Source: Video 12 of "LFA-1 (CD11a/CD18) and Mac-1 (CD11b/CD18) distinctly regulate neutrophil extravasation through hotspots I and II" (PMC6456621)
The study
The authors use two-photon microscopy in living, anaesthetised mice to film neutrophils leaving blood vessels of the exposed cremaster muscle. They call a site of entry into the endothelial cell layer "hotspot I" and a site of exit through the underlying basement membrane and pericyte sheath "hotspot II".

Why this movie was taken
To follow individual neutrophils through the vessel wall in CD18-mCFP knock-in mice, with the vessel stimulated by the bacterial peptide fMLP. Labels in the frames: neutrophils cyan (CD18-mCFP), CD31 red (endothelial cells, antibody stain). Basement membrane and pericytes are not labelled. The red round bodies beside the vessel are not identified. Single panel; a title, "Close Hot spot I and II", and a white arrow appear at the start. The caption also covers a "distant" route; whether the sequence is replayed for it is unsure. Methods give one image stack every 30 s, 1 µm steps, 25–30 µm deep. The printed clock reads 00:00:00 in the first frame and 00:27:30 in the last. Scale bar 20 µm.

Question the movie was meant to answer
What path does each neutrophil take through the vessel wall, and how long does it spend there?

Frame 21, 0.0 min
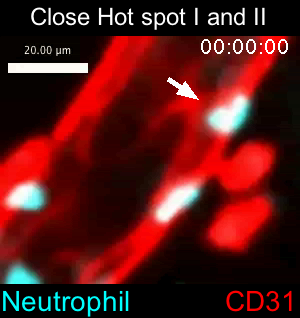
This is a venule, probably postcapillary, about 35 µm across, and neutrophils are leaving the blood through its wall. CD31 marks the endothelial cells, which form the two bright edges and the fainter wall between them. Outside them lie the basement membrane and pericytes, unlabelled here, so a neutrophil's exit through that outer sheath must be inferred from its position. fMLP, a bacterial signal, activates neutrophils through formyl peptide receptors. In other work, β2 integrins (CD18 paired with CD11a or CD11b) then hold them to endothelial ICAM-1 while they crawl, cross the endothelium, often at junctions, and move beneath it until they find a permissive gap in the sheath. The experiment asks whether entry (hotspot I) and exit (hotspot II) lie close together, and how long the passage takes.

Recruitment is already under way. The arrowed neutrophil is bent and two-lobed and sits across the wall, while its neighbour is stretched along the same wall for about 13 µm. In both, CD18 overlaps CD31 but the outer edge is free of it, so they may be within or beneath the endothelium, though overlap in depth could look the same. A rounder neutrophil on the opposite wall bulges toward the lumen and is probably adherent. One frame cannot show direction.

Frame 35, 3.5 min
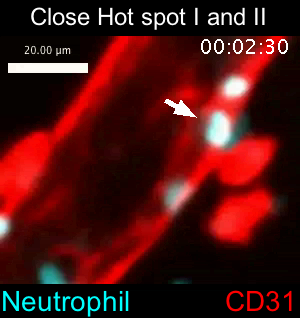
Neutrophils are crowding into one short stretch of wall, and at least one now appears to straddle it. By 1:30 on the printed clock, the arrowed CD18 signal has one lobe on the luminal side of CD31 and one outside it, as expected of a cell squeezing through, or of two cells in succession. By 2:30 the inner lobe is bright and the outer one dim. That could be an exiting cell moving out of depth with a follower behind it, or one cell redistributing its bulk, so exit is not established. A separate rounded neutrophil sits about 11 µm farther along the wall; the two-lobed body I treated as one neutrophil may have been two.

The stretched neighbour on the same wall shortens and bulges outward by 1:30, then only faint, luminally placed signal remains; retreat or replacement are both possible. On the opposite wall, the adherent neutrophil moves about 4 µm by 0:30 so that it overlaps the CD31-bright body there, and its signal then fades almost completely by 2:30. It has probably slipped into the wall or behind that body, out of depth. A different neutrophil, at the field edge from 0:30, stays nearly still.

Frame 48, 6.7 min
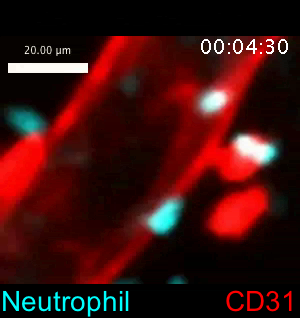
The arrowed neutrophil completes its passage, carrying its bulk outward through a narrow opening and then pulling in its rear. By 3:30 on the printed clock it spans about 17 µm, with a dim tail still in the CD31 wall, a thin neck just outside it and a bright body over the round perivascular structure. By 4:30 the tail is gone and the cell is a compact 12 µm. This continuous bridge favours one cell shifting its bulk over my exit-plus-follower alternative. The neck probably marks a gap in the unlabelled sheath close to the endothelial crossing, and the authors hold the movie at this image, presumably as hotspot II. Actomyosin contraction likely frees the rear. Seen straddling at 1:30, the cell is clear of the endothelium by 4:30, so crossing took roughly three minutes.

The rounded neutrophil on the same wall has crawled several micrometres toward the vacated site, now nearer the lumen. The other neighbour is bright again and interrupts CD31, possibly mid-crossing. At the opposite wall a second neutrophil probably exits: CD18 signal returns over the CD31-bright body at 3:00, reaches its outer edge at 4:00 and lies outside CD31 by 4:30. It may be the cell that faded there; where it crossed the endothelium is not seen.

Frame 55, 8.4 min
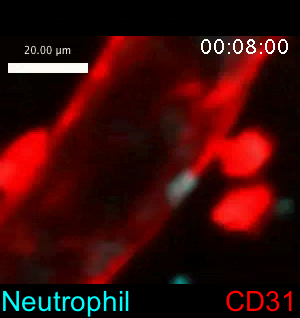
The exited neutrophil changes from squeezing to fast interstitial migration, now that the sheath no longer confines it. Between 4:30 and 6:00 on the printed clock it travels over or around both perivascular round bodies, covering about 23 µm (roughly 15 µm/min) while staying compact. At 6:30 it is about 5 µm farther into the tissue and stretched to 13 µm, and by 7:00 it is no longer seen. Its speed supports a completed exit. fMLP probably guides it, though no gradient is visible.

Inside the vessel, entry is less committed. By 5:30 a second neutrophil lies luminal to the cell still on this wall, perhaps the rounded cell after a 20 µm jump. The two touch at 6:00 and 6:30 and are apart by 7:00, leaving one in the wall and one on the luminal side farther along, which then disappears by detachment or depth. Which cell is which is uncertain. CD31 looks continuous where the wall cell had interrupted it, weakening my mid-crossing reading; it may have probed and crawled on.

The remaining wall cell shrinks by 7:30, then lies dim and elongated along CD31, so it may be moving out of depth; exit is not shown.

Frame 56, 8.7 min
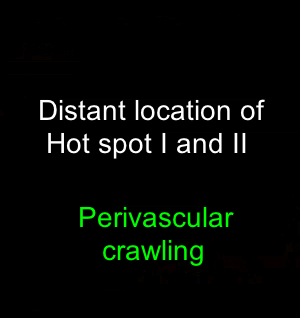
No neutrophil or vessel is visible here, so this interval adds no evidence about the system; a title card closes the "close" sequence and introduces the "distant" route, labelled perivascular crawling. At 8:00, the last image before the card, one neutrophil still lay elongated along the CD31 wall, so its exit stays unresolved.

On the distant route, a neutrophil should cross the endothelium at hotspot I, then crawl between the endothelium and the sheath until it reaches hotspot II. In other inflamed venules, such crawling follows pericyte processes, using β2 integrins on ICAM-1 [PMC6530229], and ends at gaps between pericytes where basement-membrane proteins are sparse [PMC3448630]. The arrowed neutrophil, by contrast, left close to where it crossed.

The label is the authors' reading. To support it, CD18 signal must travel along the outer side of CD31 before turning outward; luminal crawling at another depth could look similar.

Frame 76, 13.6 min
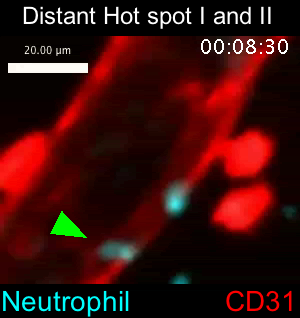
Two neutrophils now occupy the wall about 19 µm apart, and the one the authors marked for the distant route is probably entering the endothelium. Its 9–10 µm body lies obliquely, with a dim end on the luminal side and a brighter end overlapping CD31, as expected if its front is pushing into a junction. The authors hold the movie at this image, presumably as hotspot I. Faint signal lay near the same luminal site 30 s earlier, so the cell probably arrived from the blood. Adhesion above the endothelium, or overlap in depth, could look the same, and no perivascular crawling is visible yet.

The second neutrophil, about 9 µm long and brighter, sits where the CD31 edge dims near the round bodies. It may lie within or beneath the endothelium, and only about 4 µm from the elongated wall cell of 8:00, so it is probably that cell. Two further CD18 signals lie in the tissue, consistent with earlier exits by unseen routes.

The clock reads 8:30 in the same venule, so this continues the recording after only 30 s.

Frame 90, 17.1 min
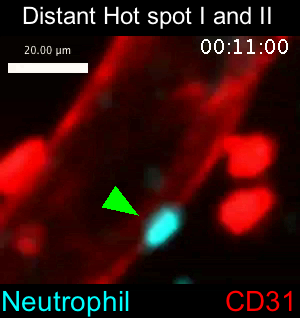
The marked neutrophil has probably entered the wall and now crawls along it until it meets the second neutrophil. By 9:00 on the printed clock its oblique, lumen-facing body has swung into line with CD31 and moved about 5 µm toward the round bodies. The second neutrophil shifts back toward it, so the two lie about 12 µm apart at 9:00 and 9:30, joined by fainter signal. By 10:00 they form two bright lobes about 17 µm long overall, with the marker still on the trailing one. By 11:00 there is a single compact body, about 12 µm long, roughly 12 µm along the wall from the marked cell's 8:30 position.

Because both cells were visible before they merged, this compact body is more likely two overlapping neutrophils than one that has contracted, although one may have moved out of depth. Signal now follows the CD31 band instead of projecting into the lumen, which fits movement within or just beneath the endothelium. CD31 is hard to see under the bright CD18, though, and luminal crawling is not excluded. The brightening more likely reflects depth or overlap than new CD18. No outward exit is visible yet.

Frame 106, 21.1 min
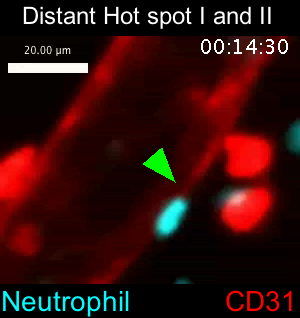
The marked neutrophil probably leaves through the outer sheath here, while the second stays in the wall. At 12:30 the wall CD18 signal is about 16 µm long and two-lobed, with faint signal just outside it. By 13:00 these resolve into a bright cell farther along the wall and a dim one, now the marked one, spreading outward. By 13:30 a process extends about 9 µm outward to the lower round body, and at 14:00 only a thin neck joins that outer lobe to a bright wall body. By 14:30 the neck is gone: the outer part lies over the round body, and a 12 µm neutrophil remains along the endothelium. That remnant is too large for a shed tail, so two cells shared the site. A bridge alone therefore does not prove a single cell, which slightly weakens my earlier argument for the close route.

The authors hold the movie at 14:00, presumably as hotspot II. If the marked cell is the one that left, it exited about 19 µm along the wall from its 8:30 entry site, 5.5 to 6 minutes later, as the distant route predicts. Its identity passes through the overlap at 11:00 to 12:00, so this is likely but not certain. The exit itself took about two minutes, about 20 µm from the first neutrophil's neck, so the two did not share a sheath gap.

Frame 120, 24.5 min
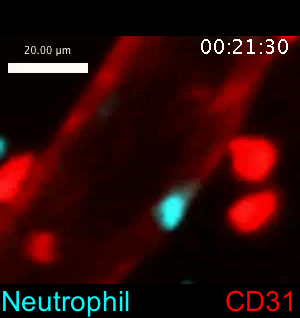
The neutrophil left in the wall crawls back and forth along it instead of leaving, as expected of a cell searching for a way out. Marker and title are now gone, and it is probably the companion of the cell that exited. It is almost still from 14:30 to 18:00 on the printed clock, although a dim process, probably a protrusion, reaches along the wall from 16:00 to 17:00. By 19:00 the compact body sits about 9 µm farther along that way, and by 20:30 it is back. At 21:30 a dim process again points along the same path.

This fits a cell confined beneath the endothelium, using actin-driven protrusions to test the sheath for a gap. Its centre stays within about 2 µm of the CD31 line, too close to tell which side it is on, so luminal crawling is not excluded, and a second cell at another depth could mimic the reversal. It has been in or on the wall for at least seven minutes, and about thirteen if it is the second neutrophil of 8:30.

The exited neutrophil fades between the round bodies by 15:30 and leaves only faint signal at the upper one until 16:30, probably migrating away or out of depth. At the opposite wall a neutrophil appears over the round body at 16:00, reaches its vessel-facing edge by 17:00 and is about 7 µm back outward by 18:00, so it may have been outside throughout.

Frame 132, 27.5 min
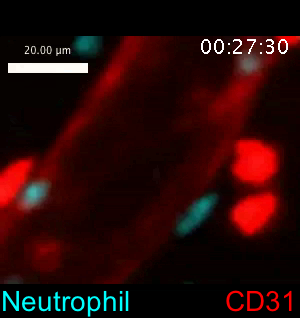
The neutrophil left in the wall makes one more excursion along it, then moves outward. It crawls about 9 µm toward the round bodies by 22:30, dims as it turns at 23:00 and is back by 24:00. This second excursion over the same stretch, with only one body seen each time, makes a two-cell explanation less likely.

Between 25:30 and 26:30 it advances about 8 µm and shifts 2–3 µm outward. By 27:30 it is a slender, dimmer cell about 15 µm long, lying parallel to the vessel just outside CD31. It has probably cleared the endothelium and may be flattened under the sheath or just emerging through it. The dimming suggests movement in depth, and no neck shows where it would leave the sheath. It has spent at least 13 minutes in or beside the wall since 14:30, and about 19 if it is the second neutrophil of 8:30, far longer than either neutrophil seen to exit there.

Recruitment continues: a neutrophil appears at the opposite wall by 25:00 and others farther along the near wall by 26:30. Outside the opposite wall, another moves through the tissue from 21:30 to 24:00.

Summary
Neutrophils in this fMLP-stimulated venule leave in two steps: they cross the CD31-labelled endothelium, then an unlabelled sheath of basement membrane and pericytes. In other work, β2 integrins support adhesion and crawling [PMC6530229], and gaps between pericytes permit exit [PMC3448630]. Times here follow the printed clock.

The first marked neutrophil lies in the wall at 0:00, appears to straddle it by 1:30, is drawn through a narrow neck at 3:30 and is compact outside by 4:30. It then migrates away over the perivascular bodies at about 15 µm/min and is last seen at 6:30. At the opposite wall another neutrophil moves outward beside a similar body between 3:00 and 4:30.

The second marked neutrophil probably enters the endothelium at 8:30, crawls along the wall and merges with a second neutrophil by 11:00. Between 13:00 and 14:30 one of the two, probably the marked one, leaves through a thin neck. The other makes two back-and-forth excursions of about 9 µm, around 19:00 and 22:30, then shifts outward and lies slender just outside CD31 at 27:30. Recruitment continues throughout.

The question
The movie answers this for two neutrophils, with different certainty. It is held at 0:00 and 3:30, then at 8:30 and 14:00, which presumably marks hotspots I and II of each route.

The close route is the better supported: a neutrophil crosses and exits within about 6 µm, in roughly three minutes from straddling to clear. Its total stay is at least 4.5 minutes if the cell in the wall at 0:00 is the same one.

On the distant route the marked neutrophil would enter at 8:30 and exit at 14:00 to 14:30, about 19 µm along the wall, a stay of 5.5 to 6 minutes. Its identity passes through an overlap with the second cell at 11:00 to 12:00, and its layer is inferred. The unmarked cell that remained stayed at least 13 minutes, and its final exit is not shown. Without a sheath label, hotspot II is inferred in every case.

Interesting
1. Three neutrophils emerge beside CD31-bright perivascular bodies (3:30–4:30 on each wall, and 13:00–14:30). The two exits on the near wall are about 20 µm apart, so they did not reuse one gap; the bodies may mark favoured regions. In TNF-inflamed venules, perivascular mast cells create exit hotspots, most within 10 µm of one [PMC9672103]. Whether these bodies are mast cells, macrophages or small vessels is unknown. Confidence is moderate for the clustering and low for the cause. Mast-cell, macrophage and pericyte labels, with many exits mapped against chance, would test it.

2. Two neutrophils meet in the wall, yet one leaves within minutes while the other stays and reverses over the same stretch twice. It could be searching between barriers, or lack a strong outward cue. In TNF-inflamed venules, blocking CXCL1 stops crawling beneath the endothelium [PMC6303217]. Confidence is high for the different behaviour, moderate for which cell left, and low for the layer. Depth-resolved tracking with a pericyte label, plus β2 or CXCL1 blockade after entry, would test it.

3. CD31 fades gradually along both walls from the first minutes, to roughly 25–60% of its starting displayed brightness by 27:30. The round bodies look constant because they are saturated, but their brightest area shrinks by about 40%, so they probably fade too. Bleaching or focus drift is therefore more likely than junctional loss. Confidence in a biological cause is low. Unstimulated vessels imaged identically, and a second junction label such as VE-cadherin, would test it.

